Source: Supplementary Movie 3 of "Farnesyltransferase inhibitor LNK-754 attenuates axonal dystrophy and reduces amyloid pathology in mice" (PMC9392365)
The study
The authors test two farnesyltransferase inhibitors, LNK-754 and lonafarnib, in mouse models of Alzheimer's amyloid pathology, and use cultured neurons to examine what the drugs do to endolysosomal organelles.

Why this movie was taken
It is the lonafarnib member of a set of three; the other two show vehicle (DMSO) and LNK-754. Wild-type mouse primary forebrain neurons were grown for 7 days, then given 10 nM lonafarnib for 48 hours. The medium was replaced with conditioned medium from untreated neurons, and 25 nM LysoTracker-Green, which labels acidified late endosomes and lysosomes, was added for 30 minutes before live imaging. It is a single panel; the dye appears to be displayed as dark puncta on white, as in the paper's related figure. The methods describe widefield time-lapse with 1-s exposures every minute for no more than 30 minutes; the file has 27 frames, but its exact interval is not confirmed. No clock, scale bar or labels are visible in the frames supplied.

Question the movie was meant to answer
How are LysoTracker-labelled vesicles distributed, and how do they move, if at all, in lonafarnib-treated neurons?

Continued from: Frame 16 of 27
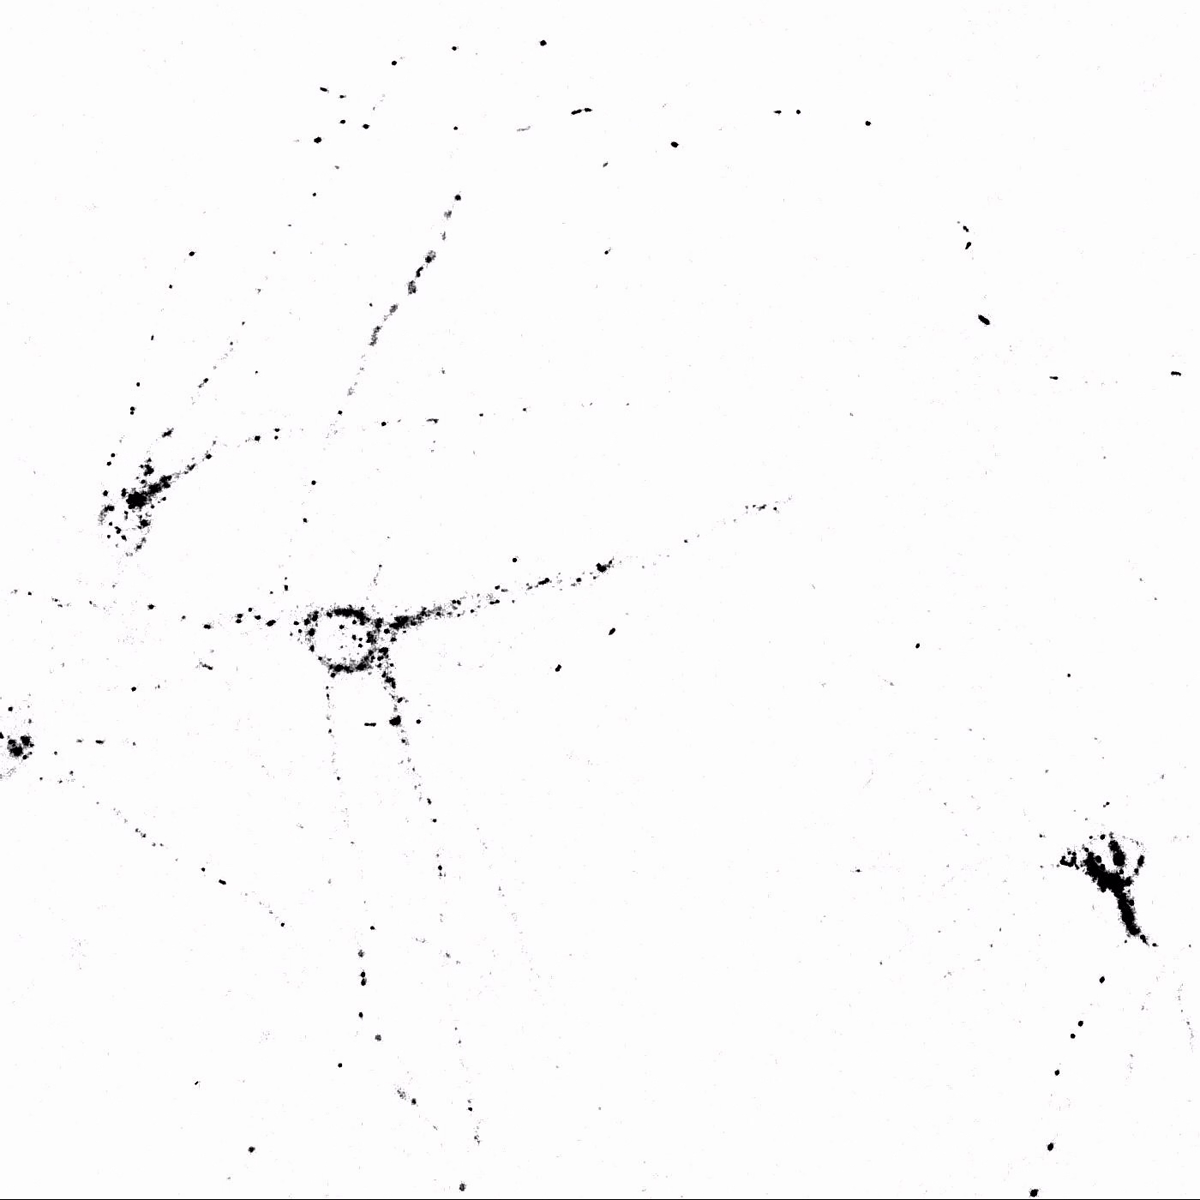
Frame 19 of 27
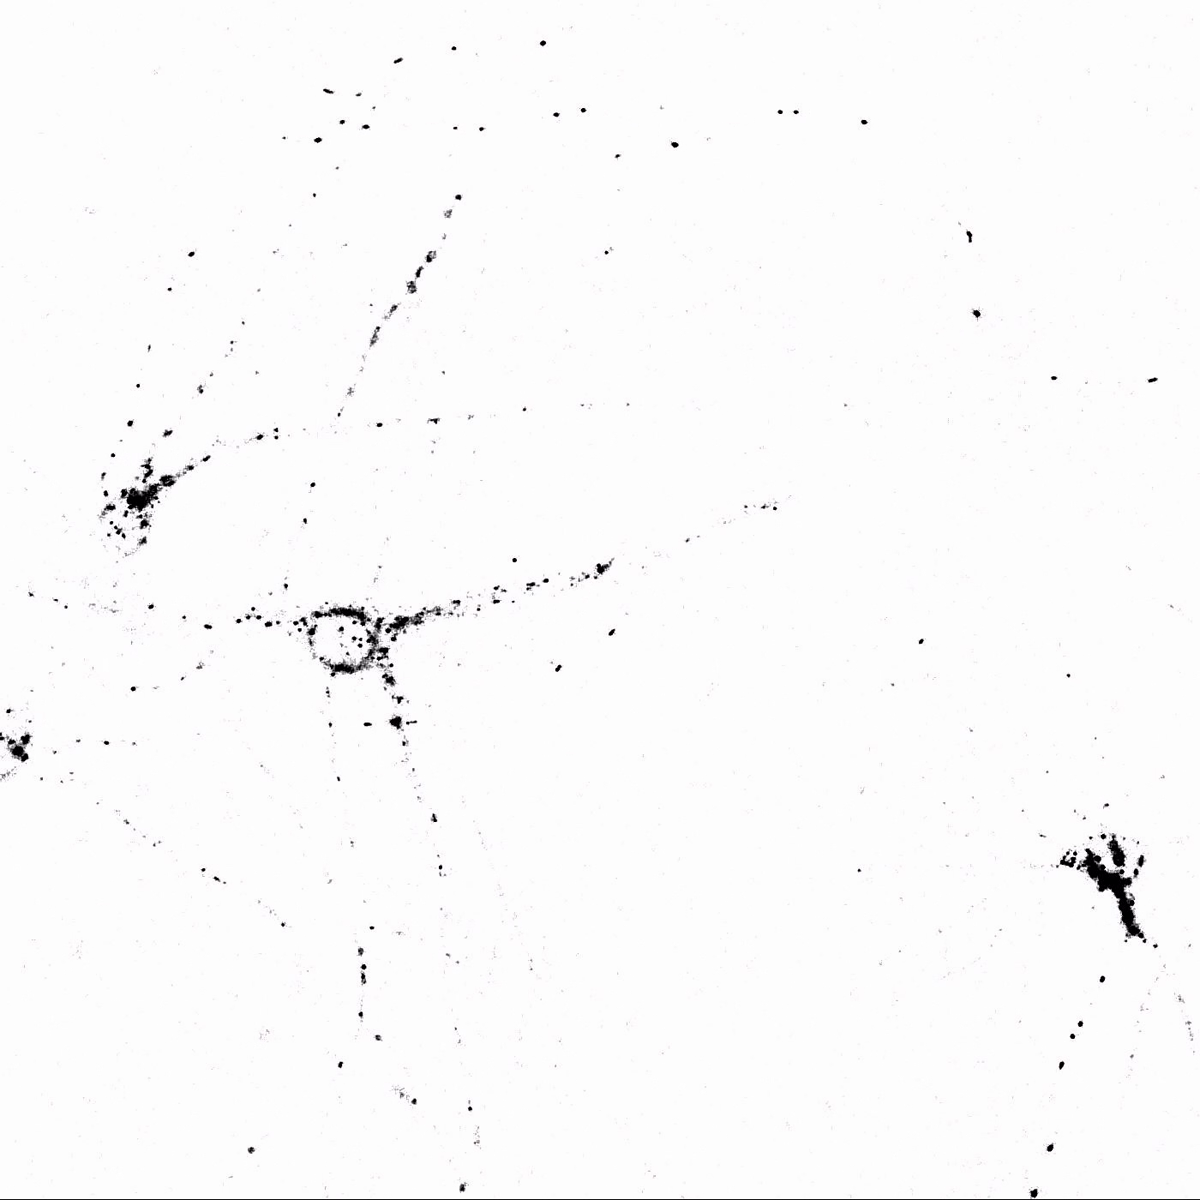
The neurons are switching individual organelles out of motion: at the upper right, the large profile takes one more step, then stalls and rounds up, supporting motion blur as the cause of its earlier stretch. The organelle ahead and its companion have come together, while the one that entered from the right edge keeps advancing. One neurite thus holds stalled and running cargo together, so the pause is probably local: motor detachment, opposing motors or tethering.

In the central neuron's lower process, an organelle creeps away from the soma until it abuts a stationary neighbour. This run is outward, but if the process is a dendrite, mixed microtubule polarity leaves the motor uncertain.

In the upper-left neuron's rising process, the enlarged body keeps moving somaward as one unit, so its puncta are fused or travelling linked. Along the top, the close pair separates as the leader pulls ahead of its stalled partner. Below the right-hand neuron, the organelle that had nearly stalled picks up again toward the soma. Somatic clusters stay put.

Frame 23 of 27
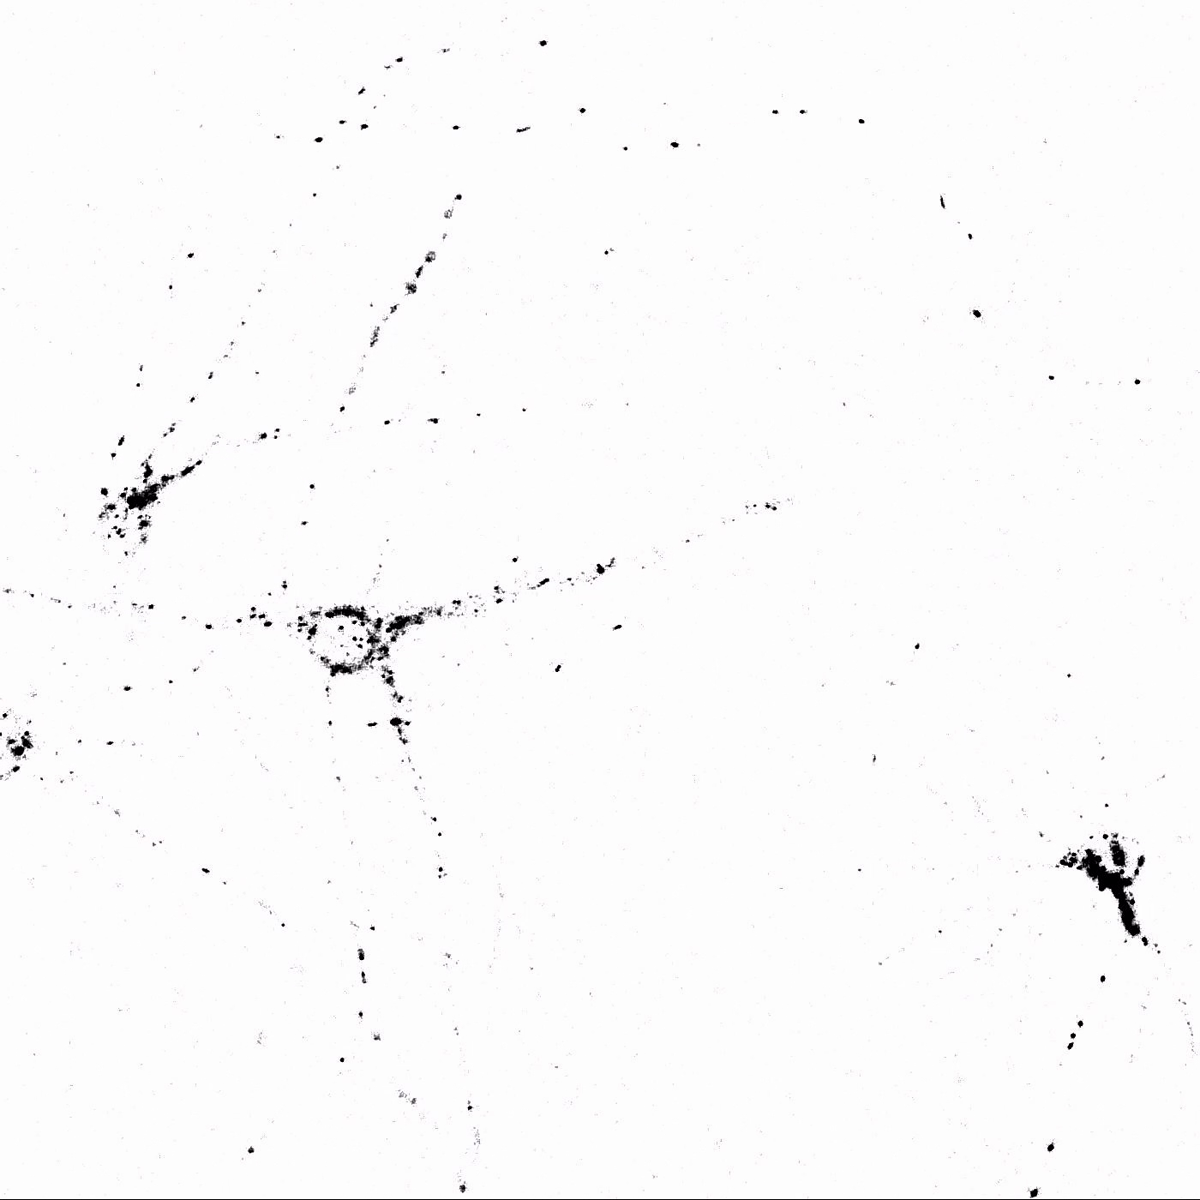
The neurons are separating organelles that had met. At the upper right, one of the touching pair pulls away and runs on along the route, stretching as it goes, while its companion stays behind and the large profile remains stalled. The contact was therefore a transient meeting, not lasting fusion, and the companion probably lacks sustained motor force. The organelle from the right edge shortens its steps, then stops and rounds up behind another parked one.

Traffic toward the upper-left soma continues along at least two processes. The enlarged body approaches the cell, elongating, with a smaller organelle following. In the same cell's sideward process, however, a large body moves outward from near the soma. Below the right-hand neuron, the organelle that resumed its run takes lengthening steps somaward and reaches a parked pair, still moving. Dynein probably drives these inward runs, although microtubule polarity is unresolved. Along the top, the leading organelle keeps running left, leaving its partner behind. Somatic clusters show no clear rearrangement.

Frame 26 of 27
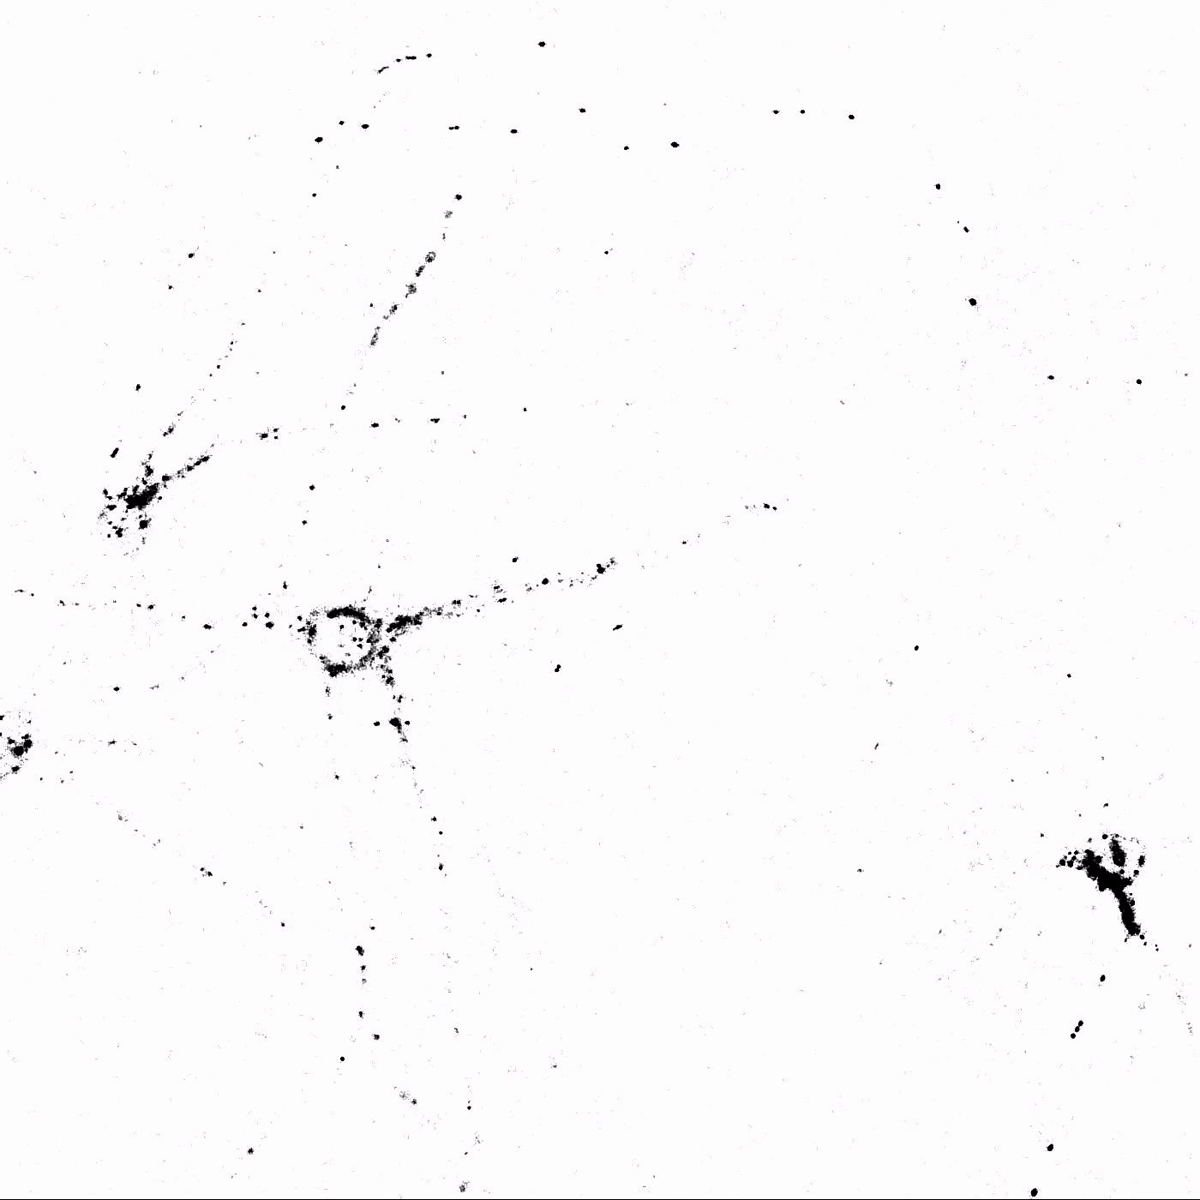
The neurons are restarting parked organelles. At the upper right, the large profile creeps on in its original direction as the runner slows and rounds up, so pauses seem reversible. The runner's former companion shifts the same way, but only within the range it has wavered over before. Near the upper left of the field, a long-parked organelle has set off leftward along a line on which another now runs rightward toward it, so this apparent neurite carries traffic both ways.

Traffic toward the upper-left soma continues. The enlarged body catches up with a parked organelle in its path and overlaps it; behind it, a small organelle catches another stationary one until they look like one punctum. Earlier meetings ended in separation or in passing, so I would not call either fusion. In the cell's second, oblique rising process, an organelle runs somaward, while in the sideward process a large body continues outward. Below the right-hand neuron, the runner slips past the nearer of the parked pair and now lies between the two, forming a row of three. The inward runs are probably dynein-driven.

Somatic clusters hold. Some dim puncta fade, more plausibly through focus or bleaching than lost acidity.

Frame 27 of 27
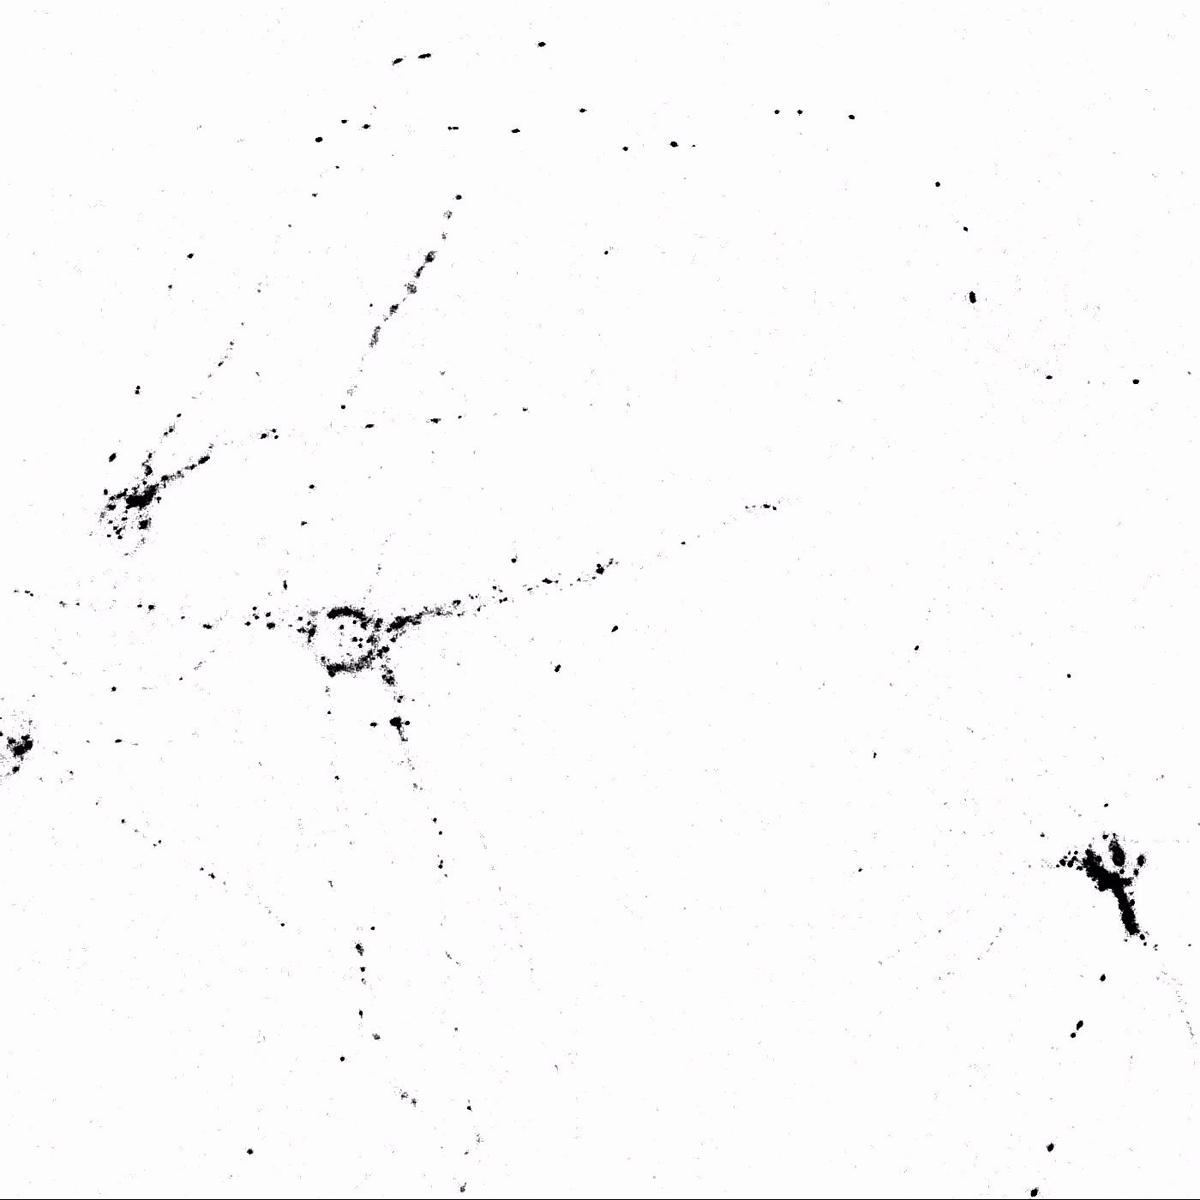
The neurons end the recording still moving selected organelles among parked ones, in short steps. Beside the upper-left soma, the punctum that looked merged resolves into two lined up along the path, both now nearer the cell than the parked one had been. Either the newcomer slipped past and the other shifted slightly, or the parked organelle was itself set moving; fusion is not supported. The enlarged body ahead still overlaps the organelle it reached and edges closer to the soma. In the cell's second rising process, the somaward organelle barely advances. Below the right-hand neuron, the runner now overlaps the farther of the two parked organelles, having left the nearer one behind, which again falls short of showing fusion.

At the upper right, the large profile creeps on and stretches while the runner's former companion holds, favouring independent transport over shared neurite drift. The two organelles farther right stay essentially parked. Near the upper left of the field, the organelles approaching head-on meet.

Somatic clusters remain in place. Bidirectional transport and a large, mostly stationary pool thus coexist after lonafarnib; whether the drug changed that balance requires the vehicle movie.

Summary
Forebrain neurons move acidic late endosomes and lysosomes along microtubules, and LysoTracker marks these organelles because the protonated dye is trapped in their acidic lumen. After 48 hours of lonafarnib, the organelles pack around somata and line neurites (frame 1). Most then hold position, while a minority run, pause, restart and sometimes reverse. At the upper right, the large profile travels steadily to frame 16, stalls by frame 19 and restarts by frames 26–27, while other cargo on the same apparent neurite keeps its own pace. Below the right-hand neuron, a single organelle leaves its partner by frame 2, runs somaward, nearly stalls around frames 13–18, resumes, and slips past a parked organelle in frames 24–26. Beside the edge-cut cell, another moves outward to frame 6, inward to about frame 11, then outward again. Somatic clusters stay in place, with local shifts in the upper-left soma; saturation in the right-hand soma would hide such movement. The denser somatic signal after frame 1 is probably display or focus.

Kinesins and dynein probably drive these runs. Elapsed time is uncertain: one-minute spacing would give 26 minutes, but moving organelles stretch by roughly two-thirds of a step, so the interval is probably only somewhat longer than the exposure and the recording much shorter.

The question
Acidic organelles concentrate around somata and in proximal processes, with single-file and isolated puncta extending far into neurites. Most are stationary over the recording, but some move directionally, toward and away from somata, in runs interrupted by pauses. Frames 1 and 6 show the distribution best; comparing frames 1, 6, 11, 16, 23 and 27 shows the movement.

The movie answers clearly that distal organelles exist and that some move. Among puncta followed for at least ten frames, about three in ten shift by more than roughly two organelle diameters. The vehicle and LNK-754 movies, measured the same way, give about one in four and one in three, so these single fields show no loss of motility with lonafarnib. They cannot establish a drug effect or its absence: cell number, density and display differ, and quantified comparison across many cells is needed. Absolute speeds, most microtubule polarities and axon or dendrite identity remain unresolved.

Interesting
Organelles meet with different outcomes. At the upper right, two come together by frame 19 and separate by frame 23; in the upper-left neuron's rising process (frames 12–16) and below the right-hand neuron (frames 24–26), runners pass parked organelles. Yet in that rising process one runner reaches a parked organelle by frame 13 and the joined body travels somaward to the end. I am confident of the passing, but cannot tell fusion from linked travel in the joined body. Two-colour dextran loading would test mixing.

Organelles sharing an apparent neurite start and stop independently, and not always in the same direction: cargo travels both ways at the upper right (frames 3–8), meets head-on near the upper left of the field (frames 23–27), and reverses beside the edge-cut cell. Direction therefore seems to be set on each organelle, by opposing motors or by choice among differently oriented microtubules. I am fairly sure of the behaviour, less of the cause. EB3 comets, axon markers and motor inhibition would help.

The oblique process between the upper-left and central neurons holds large, faint, sometimes ring-like bodies that stay put (frames 2–27). These could be swollen, weakly acidic endolysosomes, varicosities or out-of-focus organelles. My confidence in an organelle abnormality is low. LAMP1 labelling, ratiometric pH imaging, z-stacks and vehicle controls would distinguish these.

